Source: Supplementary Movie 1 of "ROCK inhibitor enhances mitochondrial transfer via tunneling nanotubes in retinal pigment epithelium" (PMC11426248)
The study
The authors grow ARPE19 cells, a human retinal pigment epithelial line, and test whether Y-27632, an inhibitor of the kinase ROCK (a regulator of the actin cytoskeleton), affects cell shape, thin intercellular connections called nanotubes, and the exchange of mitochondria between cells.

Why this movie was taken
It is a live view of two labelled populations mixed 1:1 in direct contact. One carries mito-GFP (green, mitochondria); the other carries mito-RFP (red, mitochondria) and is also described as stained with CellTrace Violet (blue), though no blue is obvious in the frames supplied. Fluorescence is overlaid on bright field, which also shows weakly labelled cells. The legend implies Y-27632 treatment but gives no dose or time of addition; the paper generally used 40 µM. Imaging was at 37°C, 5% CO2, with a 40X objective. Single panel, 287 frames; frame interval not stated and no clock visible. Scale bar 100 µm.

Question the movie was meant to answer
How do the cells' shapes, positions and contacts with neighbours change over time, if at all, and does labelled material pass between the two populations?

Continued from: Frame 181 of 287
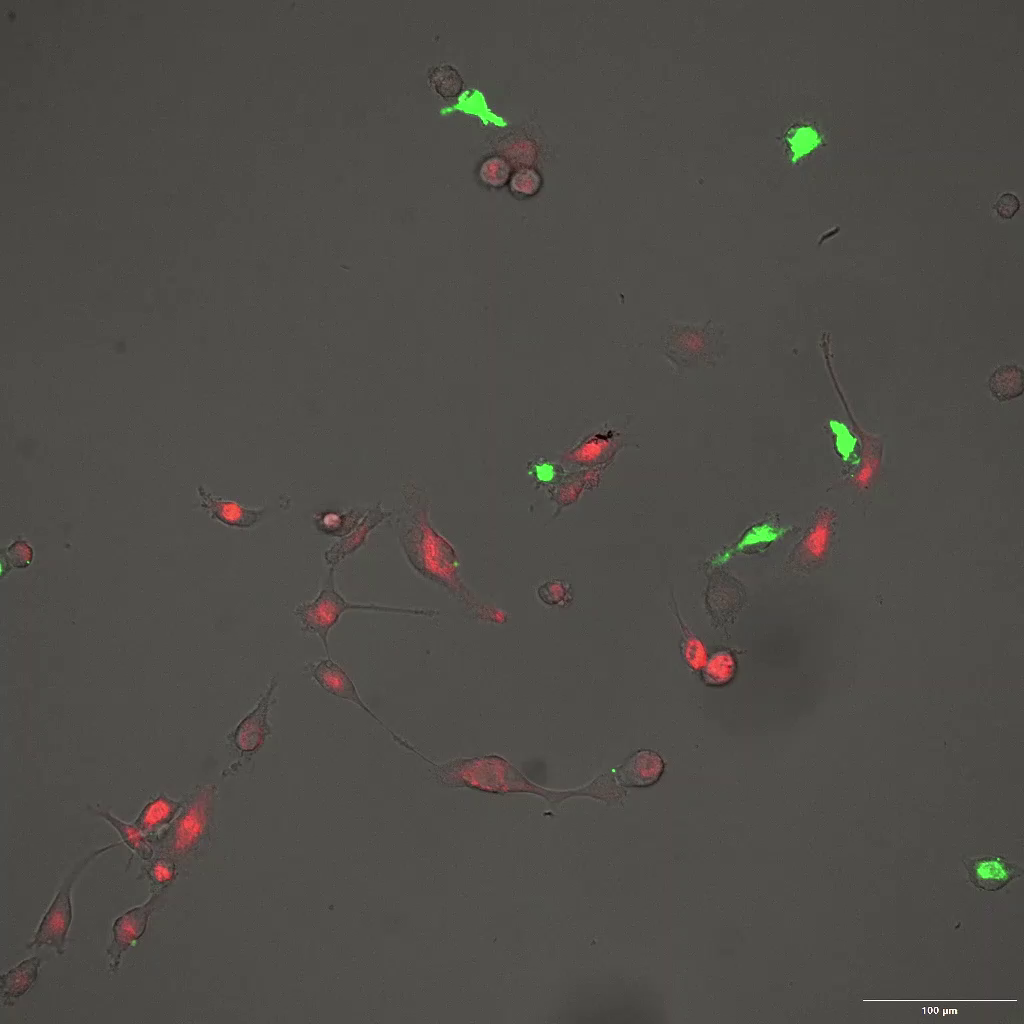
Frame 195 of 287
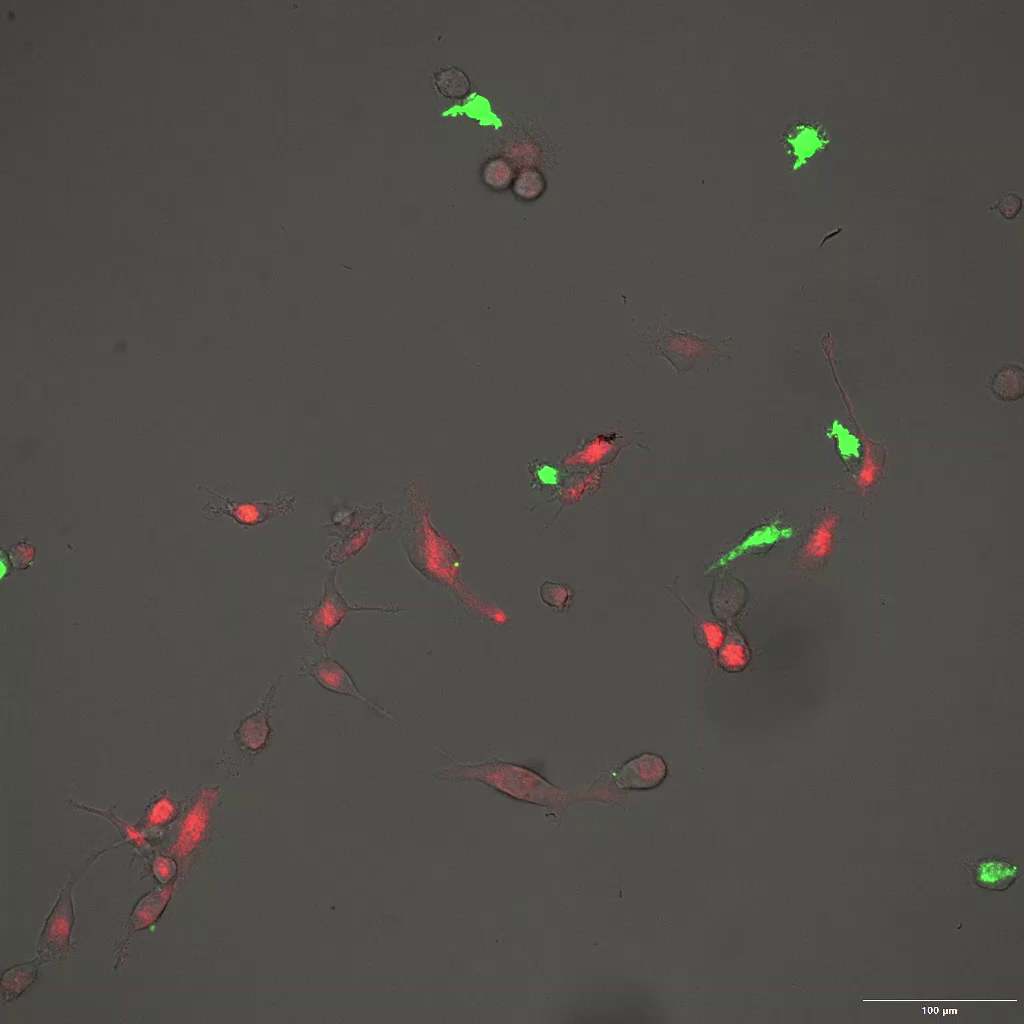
The new daughter cells are moving together before respreading, probably as actomyosin rounding tension relaxes and adhesion resumes. The sister pair shifts about 12 µm toward the pale cell, and the rounder daughter's pale leading side meets that cell's edge while its mitochondria stay toward the rear. The upper sister keeps its arm and gathers its hollow ring of mitochondria into a compact mass. The elongated mito-GFP cell meanwhile fills its tail with a more continuous mitochondrial network beside the pale cell, probably by transport along microtubules, with no visible entry into that neighbour.

The condensed round cell on the left-central group dies. At about frames 184–186 it swells, a pale halo spreads from it, mito-RFP is lost almost at once, and F-actin-bearing fragments scatter around a small bright remnant. Condensation followed by sudden rupture fits apoptosis ending in lysis. The spread cells beneath and beside it remain.

The flattened doublet cell reverses direction, moving about 17 µm toward its partner, and its link to the companion's tail thins to a faint thread. The left-central cell shortens its freed long arm by about 25 µm.

In the lower-left cluster, a mito-RFP cell moves up against its neighbours, carrying the mito-GFP dot at its outer edge, which favours surface attachment over uptake. The tall cell's and doublet's dots remain discrete; transfer is unshown.

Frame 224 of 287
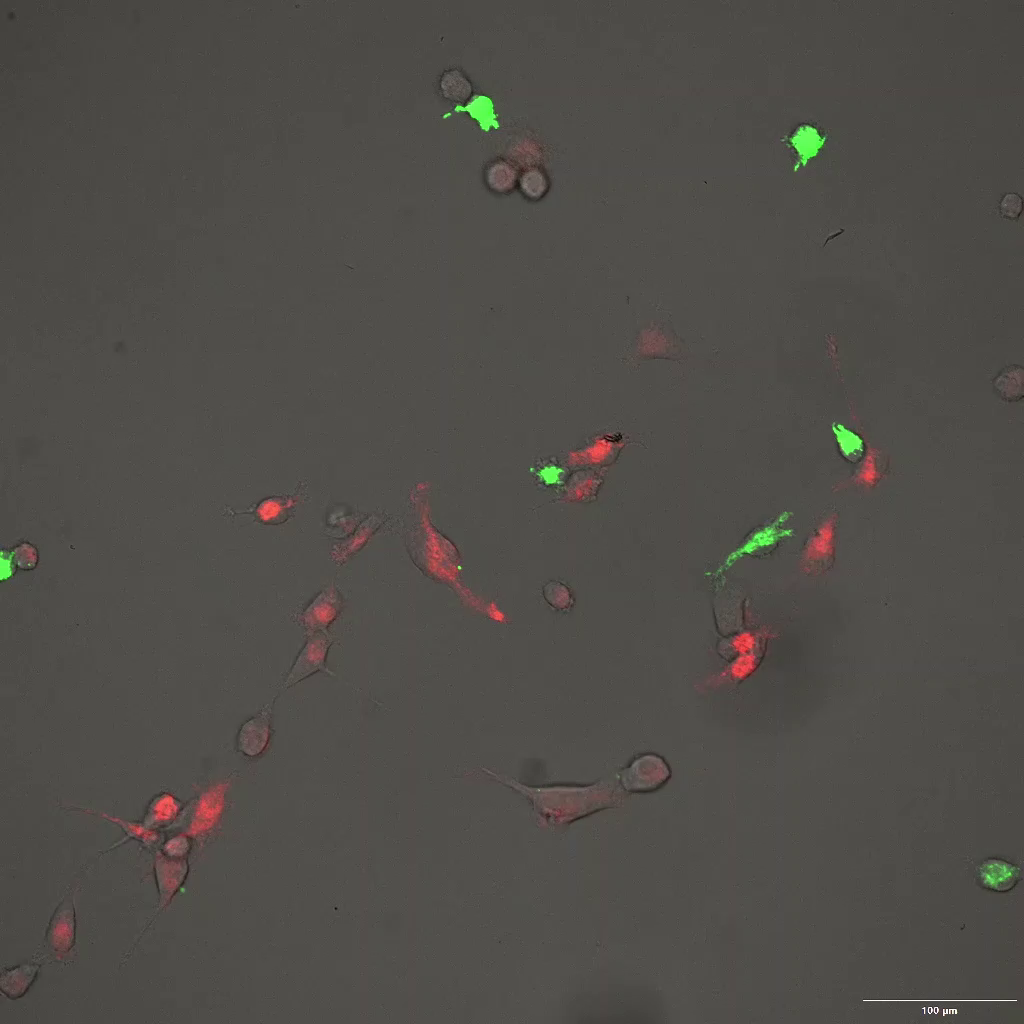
The sister cells enter postmitotic respreading. They stay compact at first while the upper one loses its inherited arm, so that anchor was temporary. They then send mito-RFP-bearing extensions away from each other, and their mitochondria loosen from dense masses into networks, probably as new adhesions form and microtubules spread outward. The pale cell lengthens against them, and the elongated mito-GFP cell's tail reaches its upper edge with no visible mitochondrial entry.

The flattened doublet cell translocates about 30 µm toward its partner, broadening at the contact while its rear retracts. This coordinated advance needs contractility as well as protrusion. Its thread to the companion disappears as the companion moves the other way, joins the left-central cell, and also fuses margins with the pale cell above the lower-left cluster, so that F-actin runs along an unbroken chain of touching mito-RFP cells. Contacts are being exchanged rather than simply lost.

The top mito-GFP cell's remaining side arm thins until a mito-GFP piece looks separate from the body. The doublet's mito-GFP dot fades at the closing contact; burial, defocus or uptake could explain this. The tall cell's dot persists, and the lower-left cluster's rides along its cell's edge, so transfer remains unshown.

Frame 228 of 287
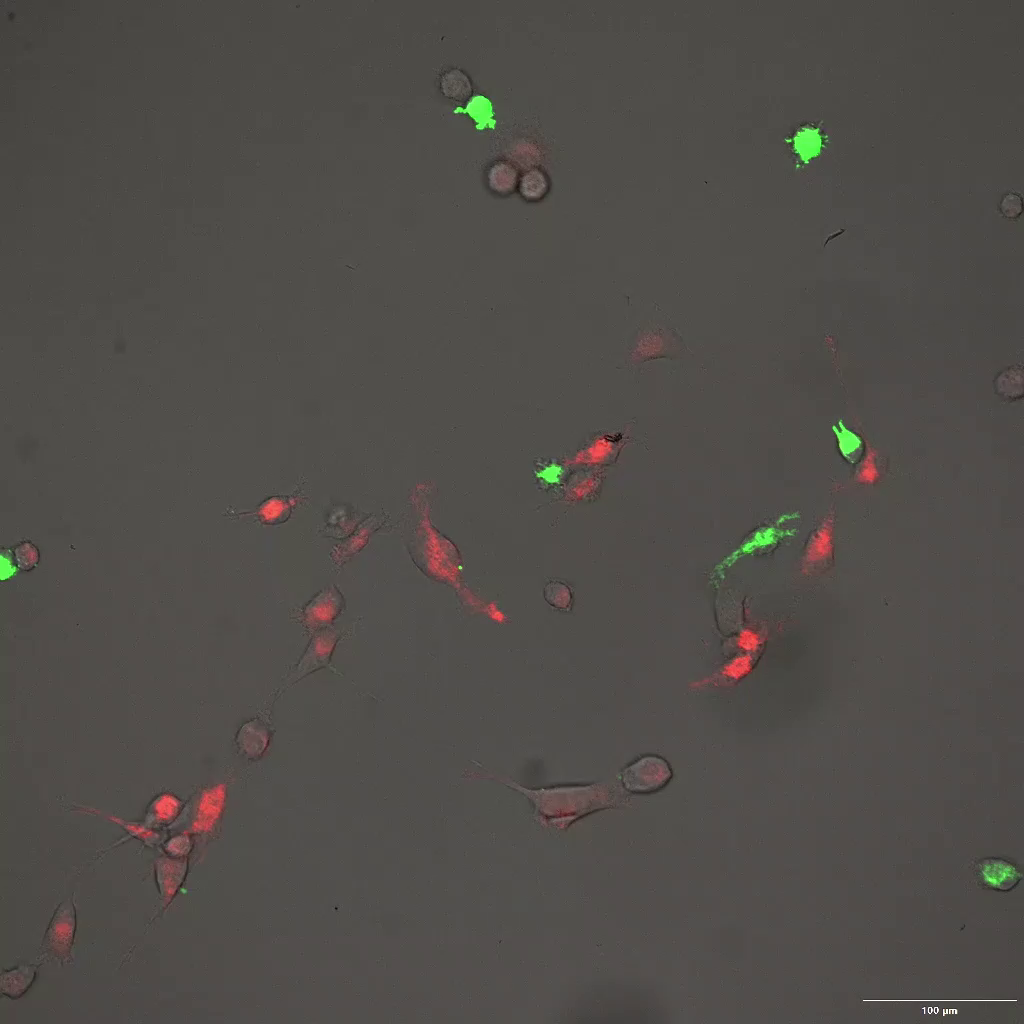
The ARPE19 cells mainly make small edge adjustments. The sister cells continue respreading asymmetrically: the lower daughter's body stretches into its mito-RFP-bearing extension, while the upper one's opposite extension becomes fainter and patchier. Mitochondria are probably following one stabilising process and withdrawing from the other. Contact with the pale cell persists.

The elongated mito-GFP cell rearranges the mitochondria in its tail beside the pale cell, with no visible entry. Its mito-RFP neighbour sends a thin, speckled process upward toward the mito-RFP cell of the right-hand pair, but continuity is unproven and both cells carry the same label. That pair's mito-GFP cell lengthens two prongs into open substrate, whereas the top mito-GFP cell shortens its arm and rounds up.

The doublet's mito-GFP dot remains faintly visible at the rounder cell's edge, so its fading need not mean uptake. The tall cell's and lower-left cluster's dots hold position; transfer remains unshown.

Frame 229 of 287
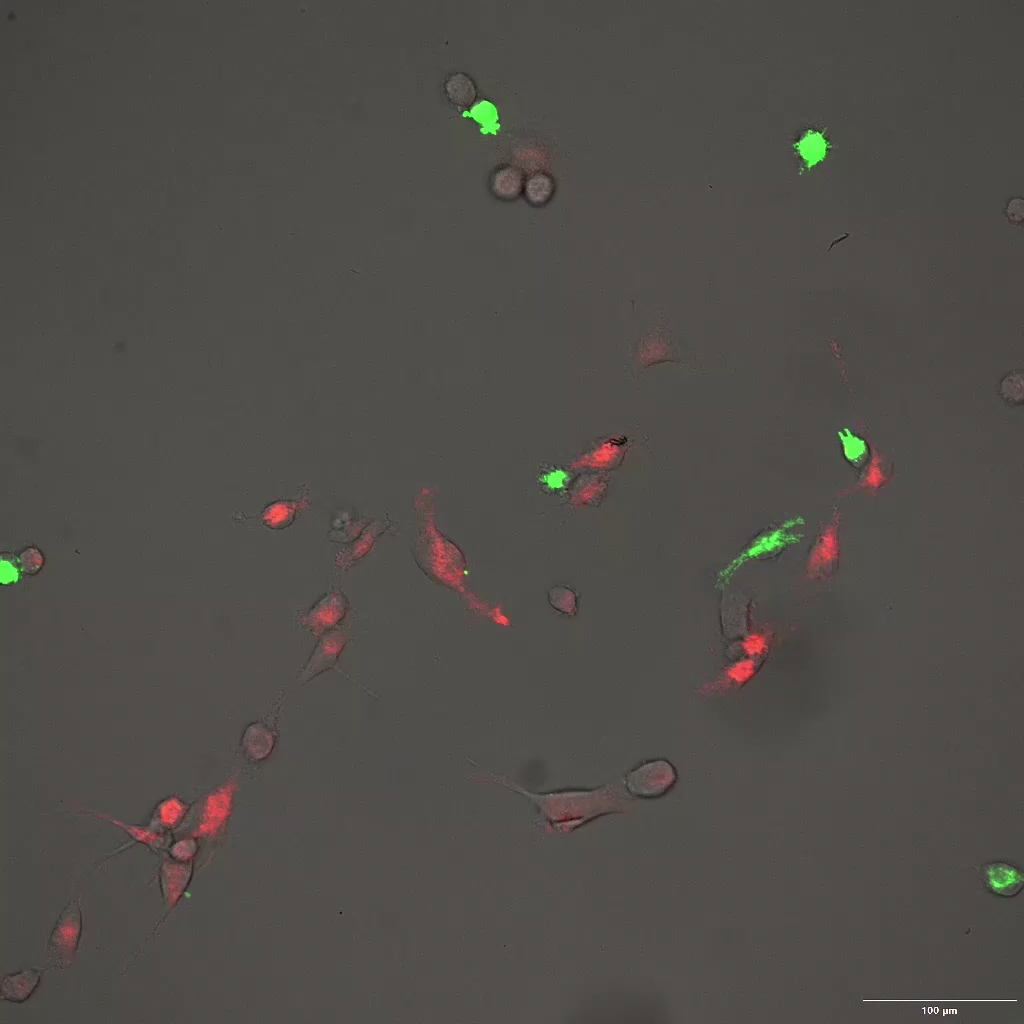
The ARPE19 cells make only small, local adjustments: the whole field shifts together, so this is stage movement rather than coordinated migration. In the right-hand pair, the mito-GFP cell's two prongs shorten, so their earlier growth into open substrate was not sustained. Its mito-RFP partner shows a clearer pointed extension toward the process rising from the mito-RFP cell below. The two cells may be probing toward each other through actin-driven protrusion, but a slight focus change could also sharpen these edges, and their shared label cannot reveal exchange.

The elongated mito-GFP cell's network looks less forked at its upper end, probably through local mitochondrial rearrangement, while its tail stays beside the pale cell without visible entry. The sister cells keep their opposed extensions and their contact with the pale cell.

The mito-GFP dots on the tall cell and lower-left cluster stay discrete at the cell edges, so transfer remains unshown.

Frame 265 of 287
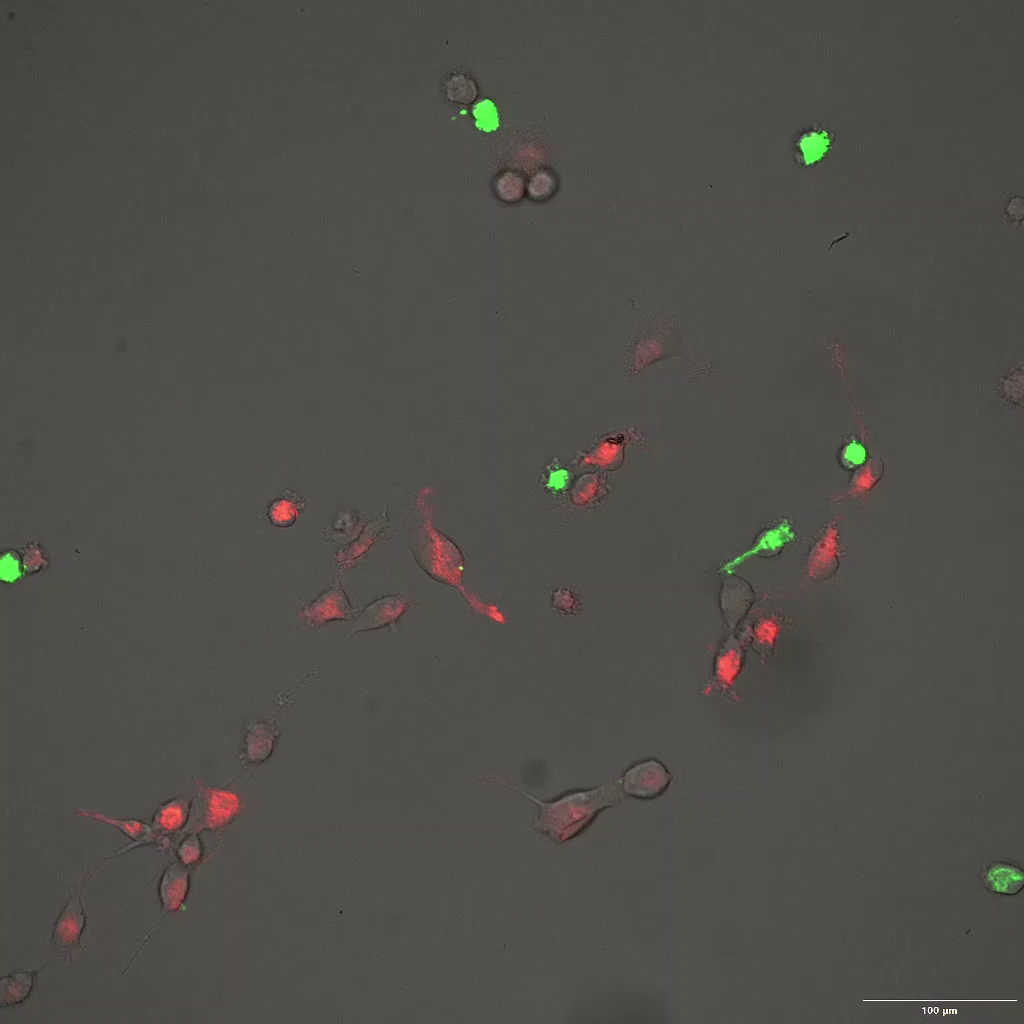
The ARPE19 cells shift toward retraction, with knobbly, actin-rich margins, while the sister cells separate. The small lone cell and several round cells roughen, and a lone mito-RFP cell loses its processes. The F-actin view shows stain filling these knobs and its total signal rising about 1.8-fold. Growing blebs start without F-actin and gain it as they are pulled back (PMC3989058), so these are retracting blebs or actin-driven ruffles; more stain entering failing cells could also brighten them. Stress, light damage or early death are possible causes.

The sisters move apart early, to roughly 35 µm, each keeping mito-RFP, while the pale cell narrows to a neck between them. The elongated mito-GFP cell gathers its network into its body, leaving a thin, mitochondria-filled tail ending in an actin-rich knob at the pale cell's edge, with no visible entry. Its mito-RFP neighbour withdraws a broad sheet, leaving a thin, mito-RFP-speckled strand toward the pale cell.

The companion crawls around the left-central cell, mostly early, and its contact with the cell above the lower-left cluster stretches into a long, beaded F-actin tether that still joins them. This resembles nanotube formation by cells moving apart, though continuity is untested and both carry mito-RFP. The doublet's junction narrows.

The top mito-GFP cell retracts its arm, leaving mito-GFP puncta beside its round neighbour, probably shed or in a dim remnant. The tall cell's dot now overlies mito-RFP signal but stays compact, so uptake and surface attachment both remain possible; transfer is unshown.

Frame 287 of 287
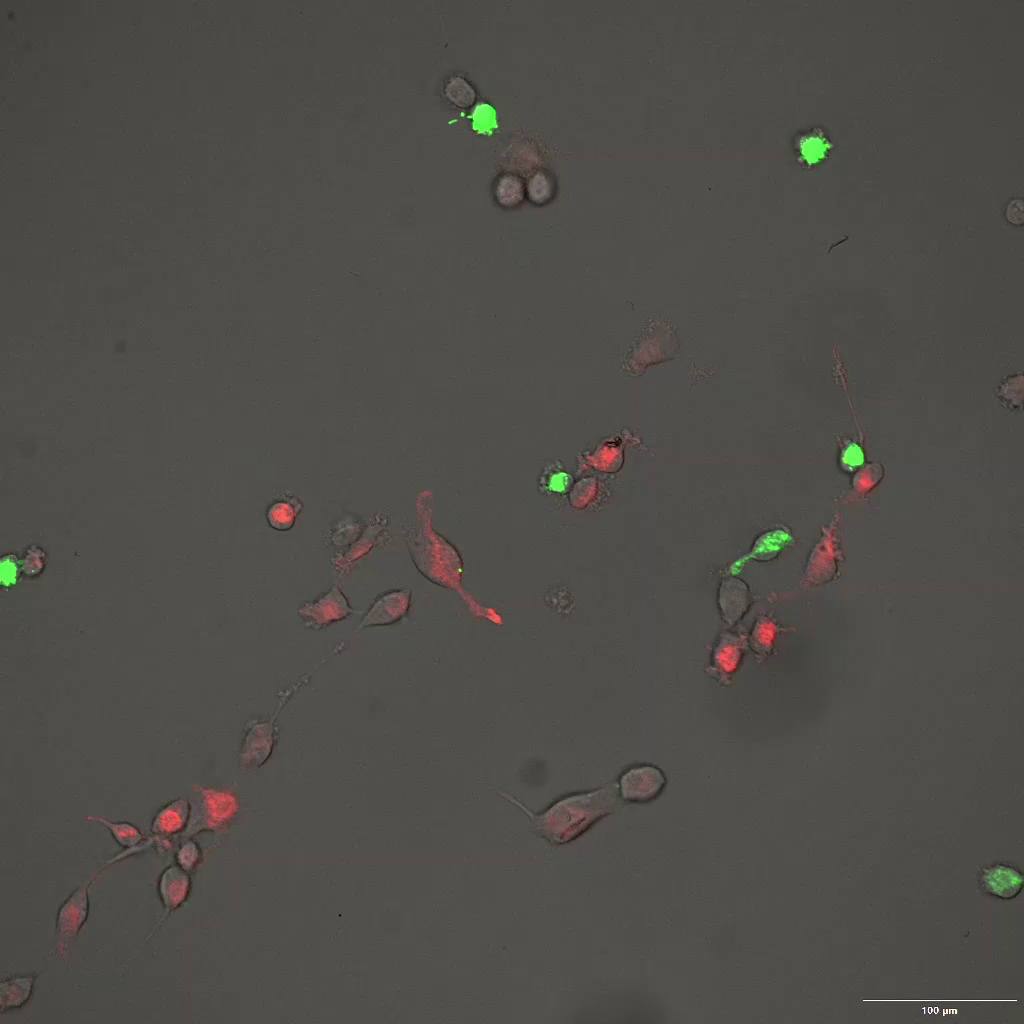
The small lone mito-RFP cell dies: mito-RFP disappears over about frames 277–281 as clear spheres balloon from it, the largest reaching roughly 15 µm before it fades, and a granular, F-actin-stained remnant stays. Ballooning with sudden loss of contents means the plasma membrane ruptured, either late in apoptosis or by direct lysis. For this cell, the earlier roughening was early death, but the top mito-GFP cell's round neighbour becomes smoother, so roughening is not uniformly fatal.

Survivors mostly retract. The lower sister shortens its extension and rounds up, and the elongated mito-GFP cell's tail becomes shorter and thicker beside the pale cell, with no visible entry. The pale mito-RFP cell above the central group has a side piece that looks detached in bright field, but a thin F-actin sheet still joins it. The tether between the companion and the cell above the lower-left cluster stays continuous in F-actin, its beads spreading along it toward the companion.

The tall cell's mito-GFP dot stays compact, and the lower-left cluster's captured dot becomes faint at its cell's edge, through shedding, defocus, fading or uptake. Contacts therefore remodelled continually, and one mito-RFP cell collected mito-GFP material from the substrate, but this movie never clearly shows mitochondria passing between living cells. In the paper's untreated movie, cells stay nearly round, which makes ROCK inhibition a more plausible cause of these shapes, although the two movies' timing cannot be matched.

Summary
ARPE19 cells spread by pushing out actin-rich membrane, which mitochondria later enter, probably along microtubules; adhesion and actomyosin tension decide which processes persist. Times are frame numbers because the interval is unknown. Mostly rounded cells attached and grew ragged edges (frames 1–7), then flattened and polarised (7–20). Several became stellate or spindle-shaped, with arms of about 55–75 µm that were added, pruned and withdrawn (20–148), though others stayed round. The same field stained for F-actin (the paper's Movie 2) shows actin in these arms and reveals contacts bright field hides. Thin links often arose when touching cells moved apart: between a left-central cell and the tall cell (44 to about 160), between the stellate and doublet cells (104–160), and between the companion and the cell above the lower-left cluster (224–287). The stellate mito-RFP cell rounded and divided into two mito-RFP daughters (165–174), which respread and separated (195–265). Two cells died by condensing or roughening and then rupturing: a round left-central cell (161–186) and the small lone cell (277–281). Late on, many cells retracted and their margins became knobbly and actin-rich. Division and body translocation suggest that contractility was not abolished. In the paper's untreated movie (Movie 4), cells stay nearly round for all 100 frames. That supports a drug effect on shape, but neither interval is stated and the starting conditions may differ.

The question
The movie answers this partly. Shape, position and contact changes are clear: compare frame 1 with 36 and 104 for spreading and arborisation, 104 with 195 and 287 for changing neighbours and later retraction. Passage of mitochondria between living cells is not demonstrated. In the right-hand mixed pair, double signal came and went with overlap (36, 60, 72, 124, 148), leaving no clear label behind. The tall mito-RFP cell carried a compact mito-GFP dot from frame 1 to 287, so its arrival was not filmed. One acquisition was filmed: a mito-GFP dot lying on bare substrate was touched by a mito-RFP cell's tip (56), carried rearward (60–72), dimmed (116–170) and reappeared at the cell's edge (175–181). That is capture of cell-free material, without a nanotube. It would still make a mito-RFP cell score as carrying mito-GFP. Several thin links contain F-actin, but continuity and suspension above the substrate cannot be judged, and the longest-lived join cells of the same label, where exchange is invisible. In Movie 2, CellTrace Violet appears in mito-GFP cells as well as mito-RFP cells and fades almost completely, so it does not identify the recipient here. Small or dim transfers could be missed.

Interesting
1. A mito-RFP cell collected a mito-GFP particle from the substrate (56–181), and mito-GFP fragments were left by the top cell's retracting arms (72, 216–287). Debris capture could therefore mimic nanotube transfer in counts of double-labelled cells. I am confident of the capture, unsure whether the particle was engulfed and whether it held mitochondria. A membrane dye, confocal z-stacks and a control with conditioned medium or separated cells would test it.

2. The dividing cell kept its upper arm through rounding and cleavage (165–195), and one daughter inherited it before losing it. In other cells, retraction fibres left during rounding carry a memory of the earlier shape into division and respreading (PMC7614879). I am confident of the division, but guidance by this arm is a guess from one cell. Imaging integrin and actin reporters through many divisions, with and without Y-27632, would test it.

3. Many cells shifted from long arms to compact, knobbly shapes late on while the F-actin signal roughly doubled (229–287). Recovery of contractility as drug is lost, light damage, or more stain entering failing cells could explain this. The trend is clear, its cause unknown. Drug replenishment, untreated and low-light controls, with viability dyes, would separate these.

